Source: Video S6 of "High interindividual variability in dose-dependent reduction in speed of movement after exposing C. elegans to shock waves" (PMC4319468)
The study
The authors expose wild-type (N2) young adult C. elegans, about 0.9-1 mm long, to pulses from a therapeutic shock wave device as a model of blast-related mild traumatic brain injury. They vary the number of pulses, the waiting time afterwards and the medium, and measure locomotion by video tracking.

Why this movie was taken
It belongs to the assay of waiting periods. Worms in liquid S-Medium in a well received 500 shock waves (5 Hz, device pressure 2 bar), stayed in the well for 180 min, and were then moved on a filter membrane to an agar plate seeded with OP50 E. coli. Single grey-scale view through a dissecting microscope; no fluorescent marker or stain is described for this assay. Assay videos were recorded for 1 min at 15 frames per second, with a field of about 10.7 by 8.0 mm; the frame timing of this file is not stated, and no clock or scale bar is visible in the frames supplied.

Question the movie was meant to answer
How do individual worms behave on the plate 180 min after 500 shock waves, and do they differ from one another?

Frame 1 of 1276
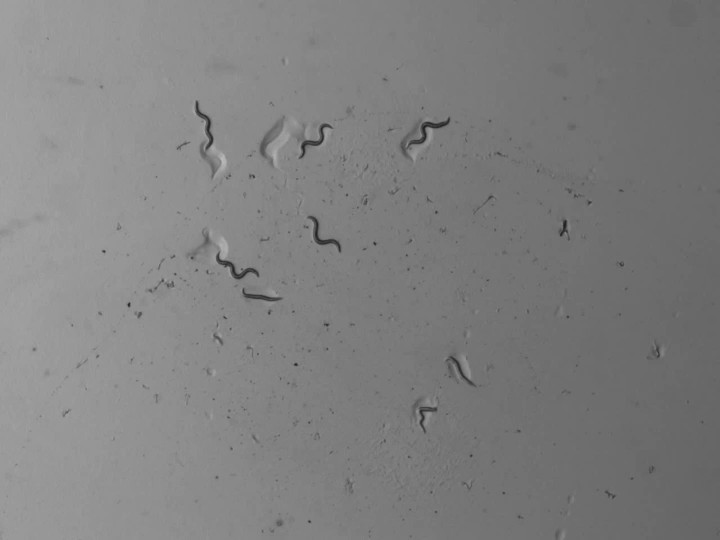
Eight adult worms lie on the agar three hours after 500 shock waves, and their postures already differ, though a single frame cannot show which are moving. A C. elegans adult crawls by passing dorsoventral bends along its body. Cholinergic motor neurons excite the muscle on one side while GABAergic neurons relax the opposite side, and stretch feedback and command interneurons set the wave's spread and direction. The muscles work against a pressurised, elastic cuticle, and a thin water film presses the worm to the agar so that bends become thrust. The experiment asks whether this circuit, its muscles or the body wall still work after the pressure pulses, and whether all worms fare alike.

Five worms hold smooth S-shaped bends along the body, the posture of crawling, so their motor system can at least form the pattern, or did so before stopping. One near the centre-left group is almost straight with a hooked end, another lies in a shallow curve, and the lowest is sharply angled, which could reflect weak or uncoordinated muscle drive, or just a turn caught midway. These three also measure only about 0.6-0.7 mm along the visible body, against roughly 0.9-1 mm for the others, so they may be contracted or shrunken, or simply smaller worms. In the angled one a straight, pale-centred arm meets a thin wavy arm at a right angle. A pressurised body normally bends smoothly, so lost internal pressure or a damaged body wall is possible, but this resolution cannot confirm it. Clear patches beside or around several worms are probably leftover S-Medium from the transfer; two worms extend out of theirs, suggesting they are crawling away.

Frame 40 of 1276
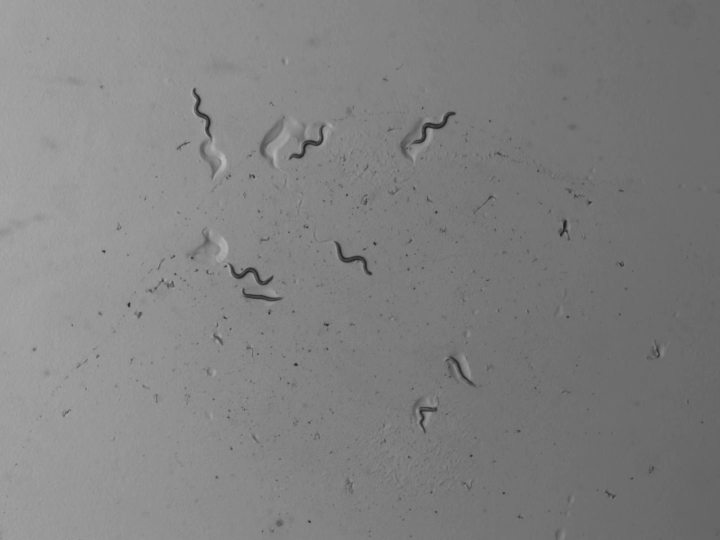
The group has split: the five worms with S-shaped bodies are crawling, while the other three stay locked in exactly the same place and posture. That argues against my suggestion that the angled worm was caught mid-turn. Stillness could mean silenced motor neurons, muscle that cannot contract, quiescence or death, and this view cannot separate them.

The worm in the middle goes fastest, covering over half a body length and leaving a thin wavy track. Its body follows the path set by its leading end, so its bends are coordinated along the body and gain good traction. The other four shift less, by about a quarter of a body length or less: two advance away from their wet patches, one works out of its own, and one moves toward the large patch beside it, perhaps in reverse. Surface tension from leftover liquid may slow them, so their lower speed need not mean neural injury.

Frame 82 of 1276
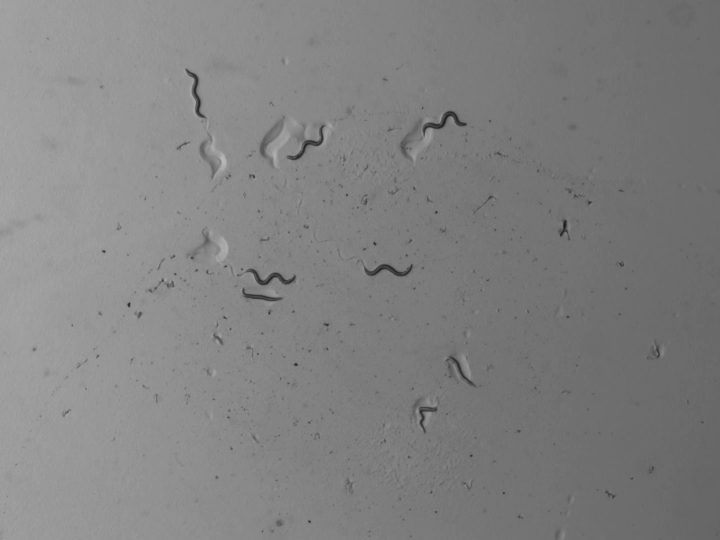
Four of the five active worms keep crawling forward, while the fifth, beside the large wet patch, has nearly stalled. Its body keeps the same bends in the same place while only the end nearest the patch swings. That end is probably the head, since head and neck muscles can explore while the rest of the body is paused. If so, its earlier movement toward the patch was forward, not the reversal I suggested. A pause of this kind can be ordinary behaviour, or liquid may be holding the worm.

The middle worm is still fastest, at well over half a body length, and it curves gently onto a new heading. Its steering therefore works as well as its wave, probably through a bias in head bending that the body then follows. The other three cover about a third of a length. One of them is already clear of its patch yet still slower, so clinging liquid cannot fully explain the differences in speed.

The three still worms show no visible bend or twitch.

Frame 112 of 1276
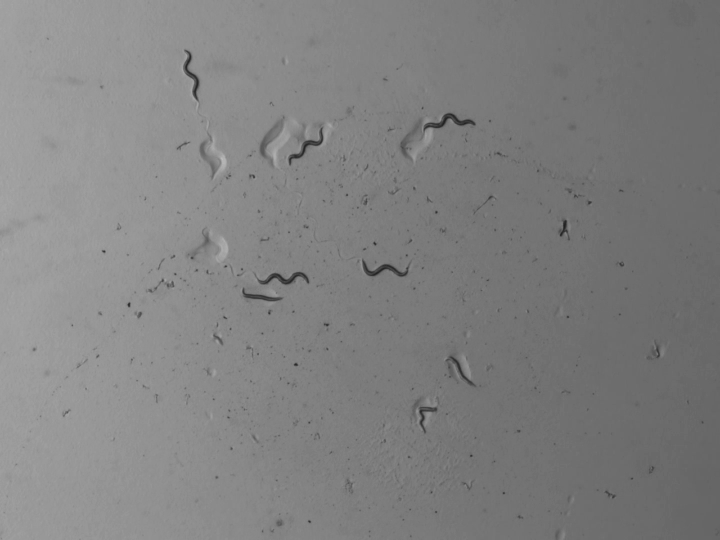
The middle worm has switched from forward to backward crawling. It first advances about a quarter of a body length. It then backs up, tail first, by about two fifths of a length, retracing its own track and leaving a short stretch of fresh groove beyond its head, so it ends a little behind where it began. In C. elegans generally, this switch passes control from the AVB interneurons and B-type motor neurons, which drive forward waves, to AVA and the A-type motor neurons, which send the wave from tail to head. A smooth reversal suggests that both circuits still work in this worm. No trigger is visible, and untreated worms also reverse spontaneously.

Three others keep crawling forward: the one farthest from the group covers about a third of a length, its neighbours less, and the slowest still has its tail at the edge of its wet patch. The paused worm again swings its presumed head while its body barely shifts, so exploration continues without much propulsion. The three still worms remain unchanged.

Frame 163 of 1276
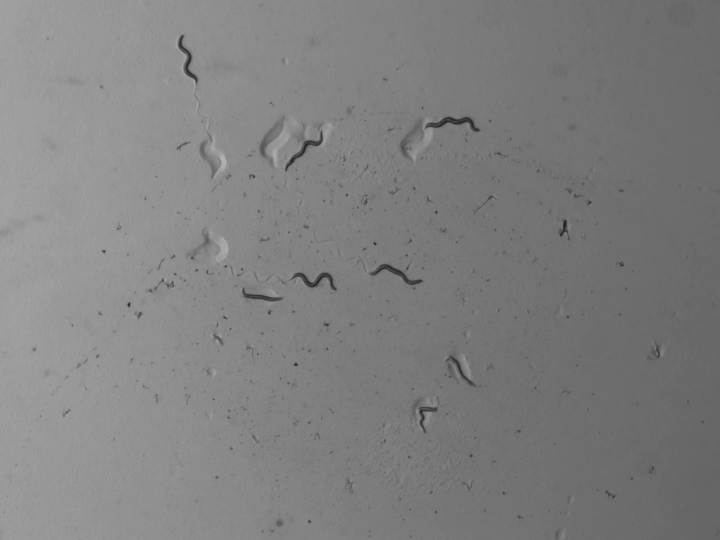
The middle worm completes a reversal followed by reorientation. It backs up only slightly more, then bends its head away from the groove it made earlier and crawls forward on a new path, about a quarter to a third of a body length, slowing toward the end. The body follows this new head bend, so control has passed smoothly back to the forward circuit, probably AVB and the B-type motor neurons. Untreated worms also make such brief reversals and course changes without a deep omega turn.

The worm beside the nearly straight one is now fastest, covering over half a length along a regular wavy track. The worm farthest from the group advances only about a quarter in a longer interval, roughly half its previous pace, while the one with its tail at its wet patch barely progresses. The paused worm mainly swings its presumed head and creeps slightly forward. Speed therefore varies over time within a worm as well as between worms. The three still worms show no response.

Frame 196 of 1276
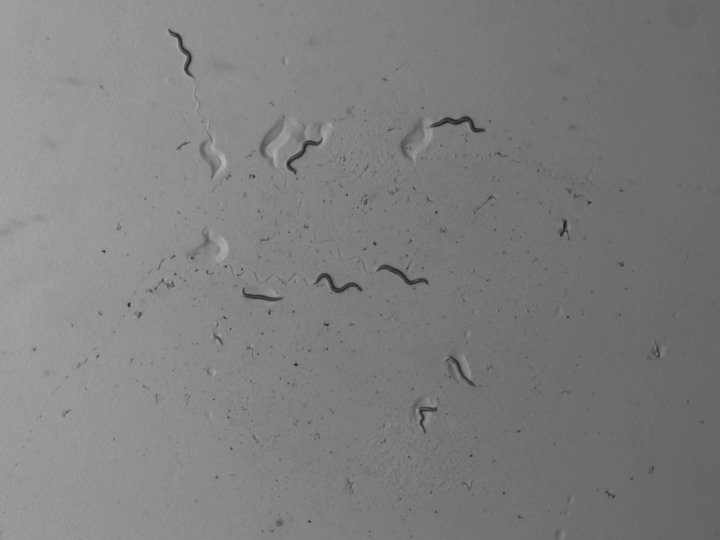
The worm beside the nearly straight one keeps an uninterrupted forward wave and is again fastest, covering about half a body length. The middle worm, the quickest at first, has almost stopped: it holds its posture for most of the interval, then creeps forward by roughly a tenth of a length. A short pause after a reversal and change of course is common in untreated worms, so it more likely reflects a temporary drop in drive to the forward motor circuit than progressive muscle failure.

The paused worm now curls its presumed head into a clear hook while the opposite end draws along behind. This strengthens the head assignment and shows the bend beginning to recruit the anterior body, giving a slight forward creep. The worm farthest from the group slows and bends its head onto a new heading, and the slow worm inches its tail to the very edge of its wet patch. The three still worms remain motionless, so the group stays divided.

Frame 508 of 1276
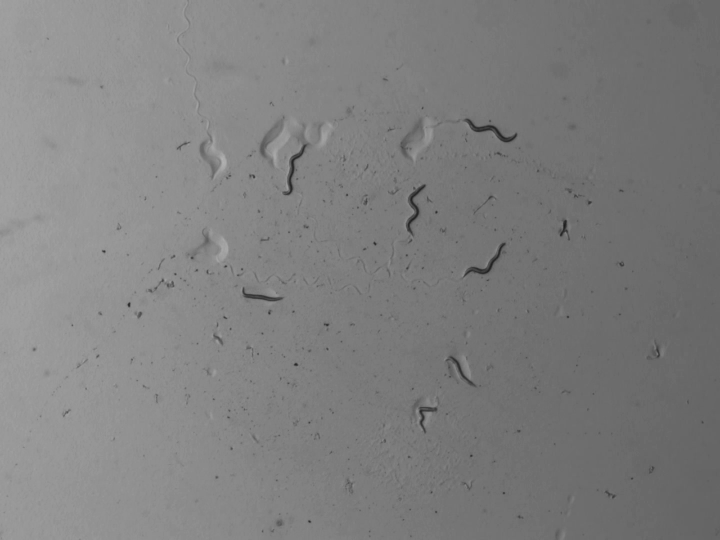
The active worms drift apart into travel and local exploration. The worm farthest from the group pulls its head back slightly, leaving small marks on the agar where it had been, bends to the other side and then crawls out of view, leaving a regular wavy track to the edge. The two leading crawlers keep separate paths throughout. The middle worm goes on ahead, about one and a half body lengths, with several short stalls. The worm that started beside the nearly straight one comes up close behind its tail, then turns sharply away toward the wet patches and covers over two lengths, with no contact visible. Late on it backs up by about a fifth of a length and swings its head to the other side before going forward again. This short reversal again runs with coordinated bends, so the switch between forward and backward circuits is not peculiar to the middle worm.

The slow worm advances about half a length and clears its patch, and the paused worm about a third, led by its presumed head. Both do most of this in the first two thirds of the interval, then mostly wave their heads. Head exploration without propulsion therefore does not require trapping liquid; low drive to the body circuit is likelier. Dwelling is an ordinary cause: untreated worms on OP50 spend about 80% of their time at low speed with frequent switches of direction (PMC2762077). The three still worms remain unresponsive.

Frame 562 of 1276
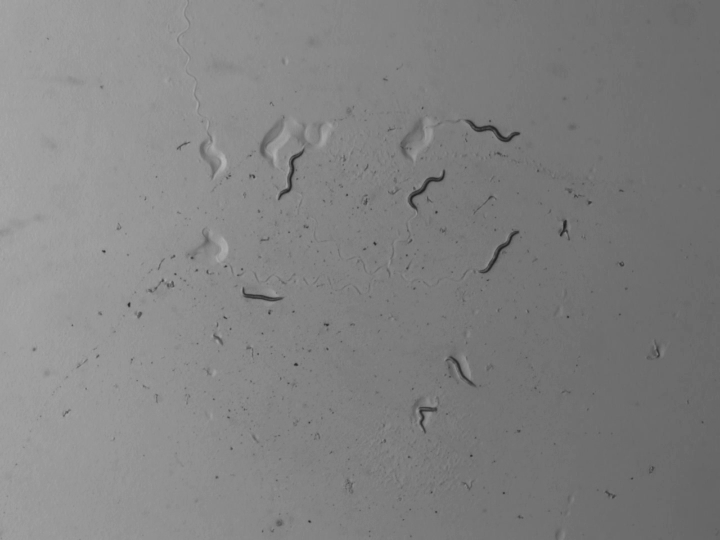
Forward drive has returned in two of the worms that had been exploring locally. The worm that recently reversed now crawls ahead by nearly half a body length, bending its head onto a more oblique heading. The other leading crawler gains about a third. In both, bends stay nearly fixed on the agar while the body slides through them, so the part that was mid-body reaches the tail. The wave therefore travels toward the tail with little slip, and their earlier slowing was reversible. That argues against progressive motor failure and fits shifting command from the forward circuit; slow, intermittent crawling is also common in untreated worms on food.

The slow worm still mainly swings its head, gaining only a few percent of a length. The paused worm creeps about a tenth. Its leading, swinging end is the one that has led it since the start, now pointing away from the patch because it bent aside and the body followed its curve, which strengthens the head assignment.

The three still worms remain motionless.

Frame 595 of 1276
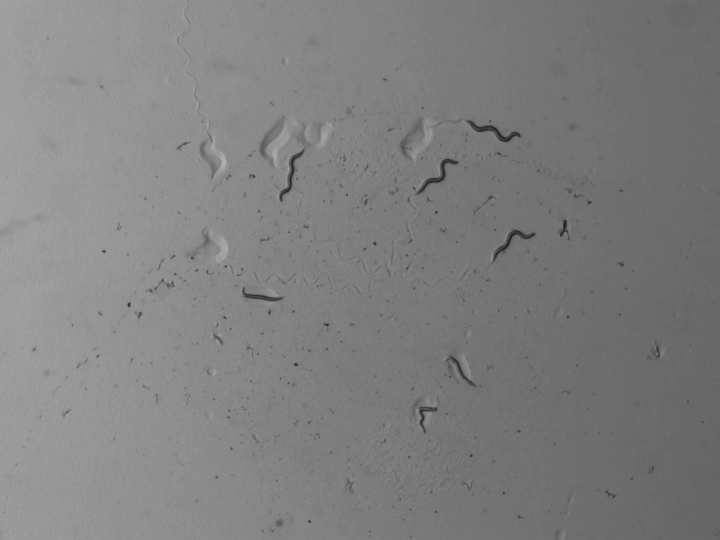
Forward drive holds in the two leading crawlers. Each gains about a quarter to a third of a body length in a shorter interval, so their pace is roughly unchanged and the recovery noted earlier was not just a brief burst. In each, the head sweeps to one side and adds a new bend at the front, while the older bends stay nearly fixed on the agar and the tail follows the same path. In C. elegans generally, head motor neurons such as SMD and RMD shape the new bend, and stretch sensing in the B-type neurons helps pass it backward. That chain appears intact in these worms.

The slow worm creeps only a few percent of a length and now barely moves its head. The paused worm shifts little except the tip of its presumed head. Both keep crawling curves, so low drive remains likely. They could be dwelling on the bacteria, as untreated worms do, or could be impaired. The three still worms remain motionless.

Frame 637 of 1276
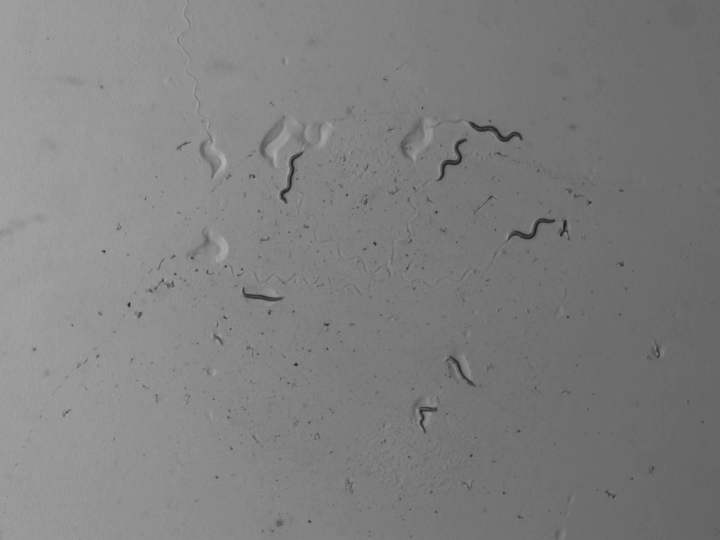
The two leading crawlers keep generating forward waves, each gaining roughly two fifths of a body length at about the same pace as before. In both, the head first sweeps to one side, then swings back the other way as the body follows, so the head oscillation alternates and each new bend is passed rearward. This probably reflects alternating drive to opposing head muscles, with B-type neurons carrying the bend along the body. One crawler's sweep is deep enough to turn it onto a steeper heading toward the slow worm.

The slow worm advances only a few percent of a length, although the crawler works well on agar less than a body length away. Poor traction is therefore an unlikely explanation, and low locomotor drive or injury fits better. The paused worm curls its presumed head into a small hook and barely creeps, so head activity still fails to recruit the whole body.

The three still worms remain motionless.

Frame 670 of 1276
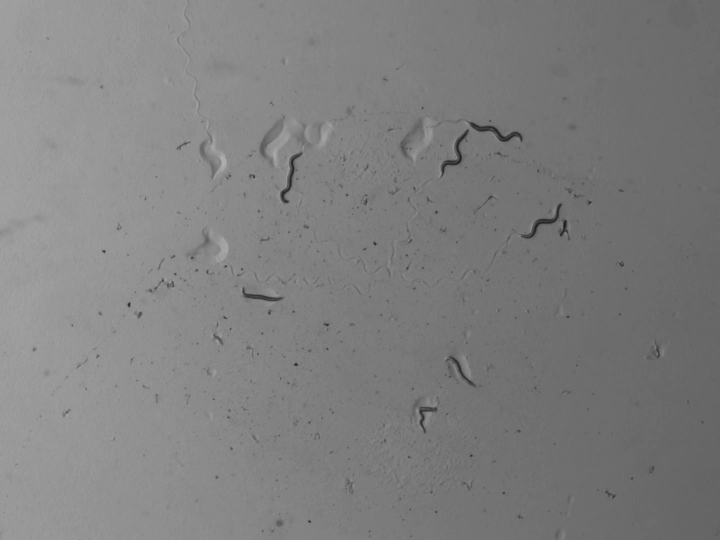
The two leading crawlers have diverged again, one still driving a steady forward wave and the other slowing sharply. The steady worm gains about a quarter of a body length while its head bends steeply away from the debris ahead and its body begins to follow. No contact is visible, so this could be an ordinary steering bend as easily as a response to the particle.

The other crawler stalls while its head swings aside, then swings back and creeps forward by little more than a tenth of a length, ending with its head almost at the slow worm's tail. It slowed before coming that close, so touch is unlikely to be the cause; a passing dip in forward drive fits better. In C. elegans, nose touch through ASH, FLP and OLQ neurons can trigger reversal, but none occurs here.

The slow worm scarcely moves despite its neighbour's approach. The paused worm recurls its presumed head without propulsion, and the three still worms remain motionless.

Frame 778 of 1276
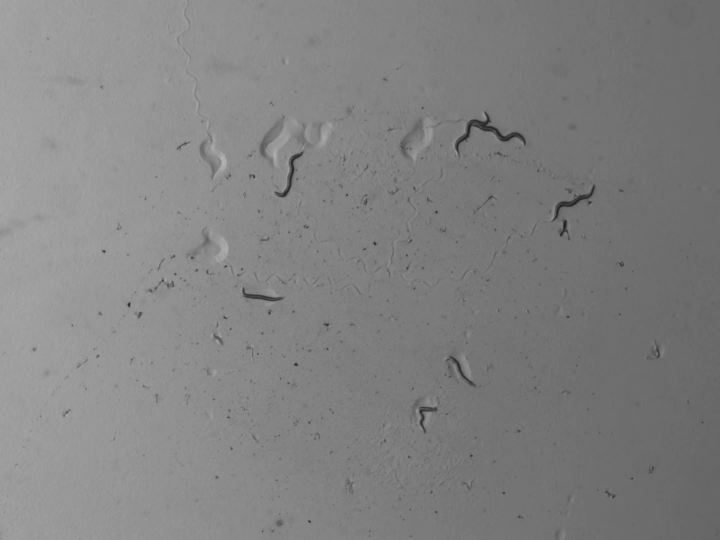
The crawler that was approaching the slow worm now meets it but does not reverse. Its head first touches the side of the neighbour's tail, swings round the tail tip, lies alongside the body as the crawler slides forward, then bends sharply away. Its body gains about half a length, more slowly than at its earlier best. A light, glancing touch may not excite the nose-touch neurons enough to engage AVA, so the missing reversal does not show a sensory defect. The late head bend could be avoidance or ordinary exploration.

The slow worm shows no clear escape response, shifting only a few percent of a length. In C. elegans generally, tail touch through the PLM neurons promotes forward crawling; here either the contact was too gentle or forward drive is low.

The other crawler passes the debris and gains about three fifths of a length, with a brief stall midway and another slowing at the end while its head takes a new bend. The paused worm unhooks and rehooks its presumed head and slips slightly back toward its patch, possibly a weak reversal. The three still worms remain motionless.

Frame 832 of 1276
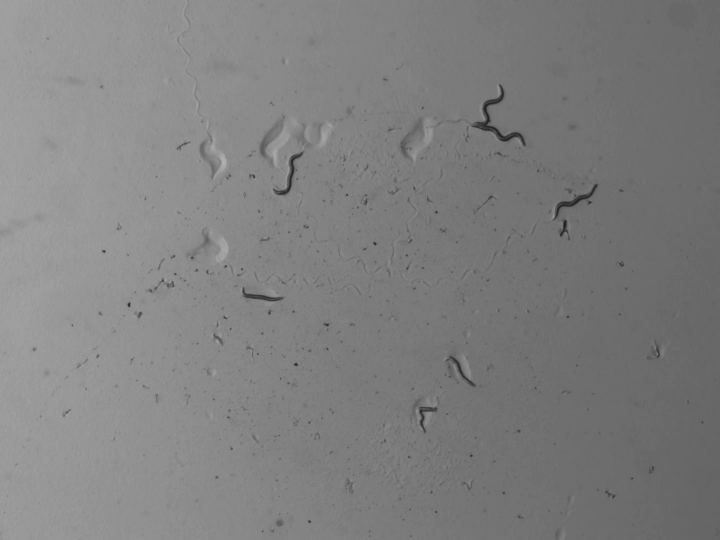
The crawler that met the slow worm now pulls clear with a faster forward run, advancing a little over half a body length in half the time its last half length took. Its head first curls to one side, then swings to the other, and its body follows this curve away from the slow worm while its tail slides along the neighbour. Head oscillation and B-type-driven propagation are therefore working well together. Contact along the body may have raised forward drive, but the burst could equally be spontaneous.

The slow worm keeps its position and posture although its neighbour slides past its tail, so even prolonged gentle contact evokes no visible escape. This fits low locomotor drive, but does not test its touch neurons, since the force may be too weak.

The other crawler has nearly stopped, moving little more than its head, so the two have exchanged fast and slow states again. The paused worm merely reshapes its presumed head hook, and the three still worms remain motionless.

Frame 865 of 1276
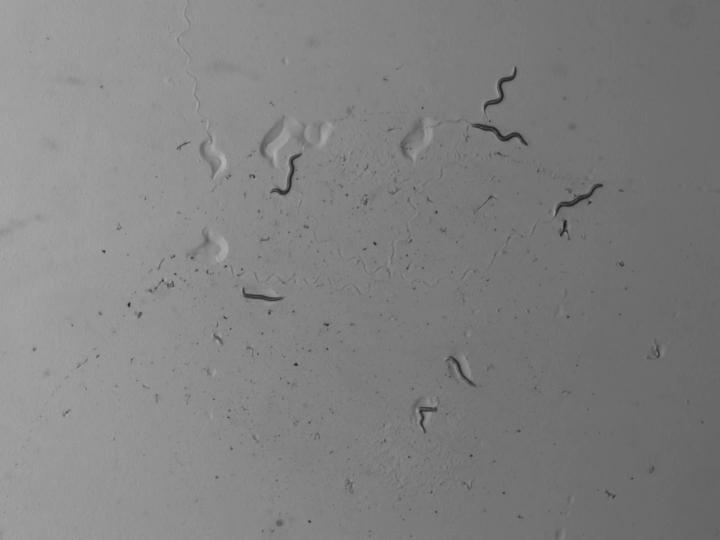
The crawler that met the slow worm keeps its forward run going and breaks contact, gaining about a third of a body length at much the same pace as before. Its head bends to one side, then swings back, while the earlier bends stay nearly fixed on the agar and the tail follows them clear of the neighbour. The forward circuit therefore still pairs head oscillation with rearward propagation, and since no reversal or sharp turn follows, the encounter probably did little more than steer the worm.

The slow worm does not respond when its neighbour leaves, shifting only its free head end by a few percent of a length. The other crawler stays in its slow state, creeping forward by less than a tenth, so its forward drive is low but not silenced. The paused worm opens its presumed head hook and draws its tail slightly after it, away from the patch, so the earlier backward slip did not become a sustained reversal. The three still worms remain motionless.

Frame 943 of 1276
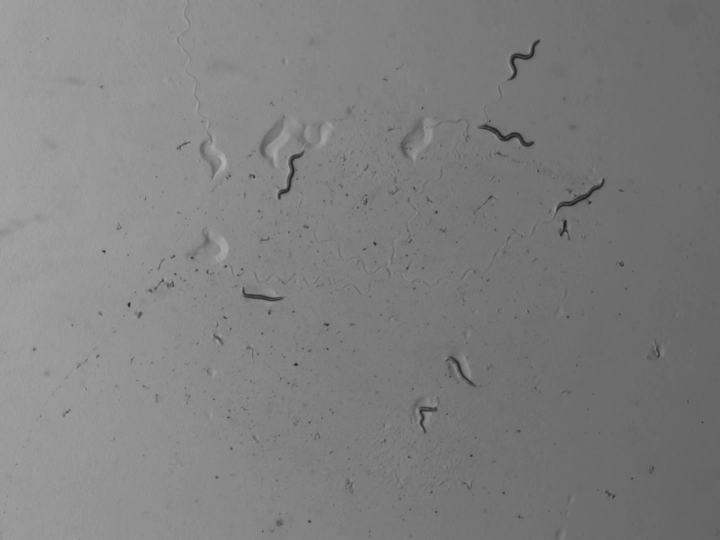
The crawler that left the slow worm keeps driving forward, but in an uneven rhythm. It gains about half a body length or slightly more, easing off midway while its head bends to one side, then picking up again as the head curves onto its new heading. Its tail follows the same path and leaves a fresh wavy groove, so the dip probably reflects momentary weaker forward drive during steering, with no sign of lost coordination.

The slow worm, now free of its neighbour, creeps steadily ahead by about a tenth, two to three times its pace before and during the contact. The touch may have raised its forward drive after a delay, or the crawler may have been holding its tail down, or the rise may be spontaneous; one event cannot separate these. Its bends are clearest in the front half while the rear stays fairly straight, so a wave that weakens toward the tail may still limit thrust. The other crawler makes only a small head movement and a slight advance.

The paused worm tightens its presumed head hook, then opens it while its tail slips slightly toward the patch, so head bending remains active without sustained propulsion. The three still worms remain motionless.

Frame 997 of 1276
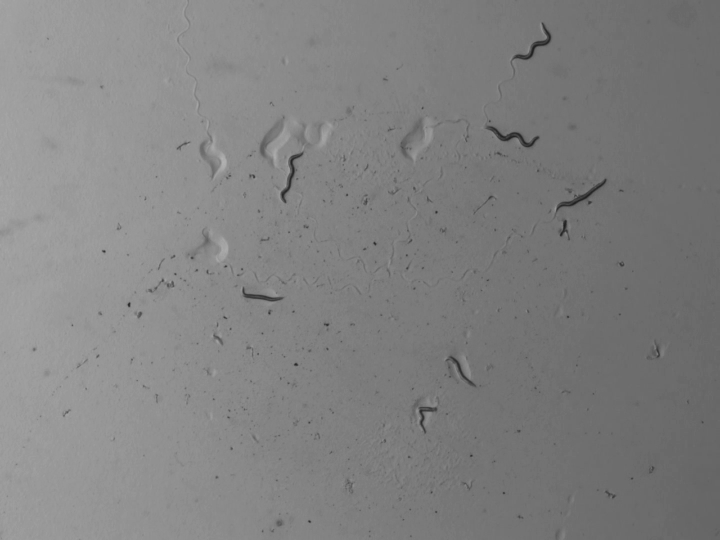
The slow worm is picking up slightly. It advances about an eighth of a body length, a little more than in the longer previous interval, while its head swings from one side to the other. Its established bends stay nearly in place as the body slides through them, so curvature now sits farther back along the worm. That weakens my suggestion that its wave fades toward the tail; intermittently low forward drive explains its slowness better.

The leading crawler keeps its pace, gaining about a third of a length. Its head first reaches forward and sideways, then bends strongly back the other way, and its tail follows the groove, so head oscillation and rearward propagation remain coupled.

The stalled crawler mostly straightens its front end and barely advances. The paused worm opens its presumed head hook and swings that end across without travelling, which fits active head circuits with little drive to the body. The three still worms remain motionless.

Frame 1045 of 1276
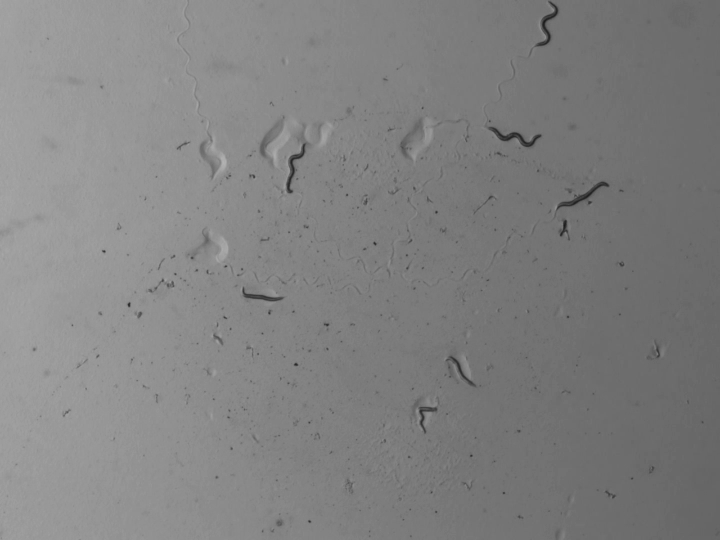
The paused worm now makes a slow but sustained move toward its patch, roughly a sixth of a body length with its presumed tail leading. Its bends stay nearly fixed on the agar while the body slides through them, so this is a propagated wave rather than passive slipping, and it strengthens the earlier hint of a weak reversal. If the swinging end is the head, the AVA and A-type circuit can work here, though with low drive. That end straightens, then hooks the other way late on.

The leading crawler keeps its forward pace, gaining about two fifths of a length. Its head has reached the edge of view, and the tail follows its bends.

The slow worm's pickup does not last: it creeps only about a twentieth of a length or less, again fitting intermittent drive. The stalled crawler rebends its head but hardly advances. The three still worms remain motionless.

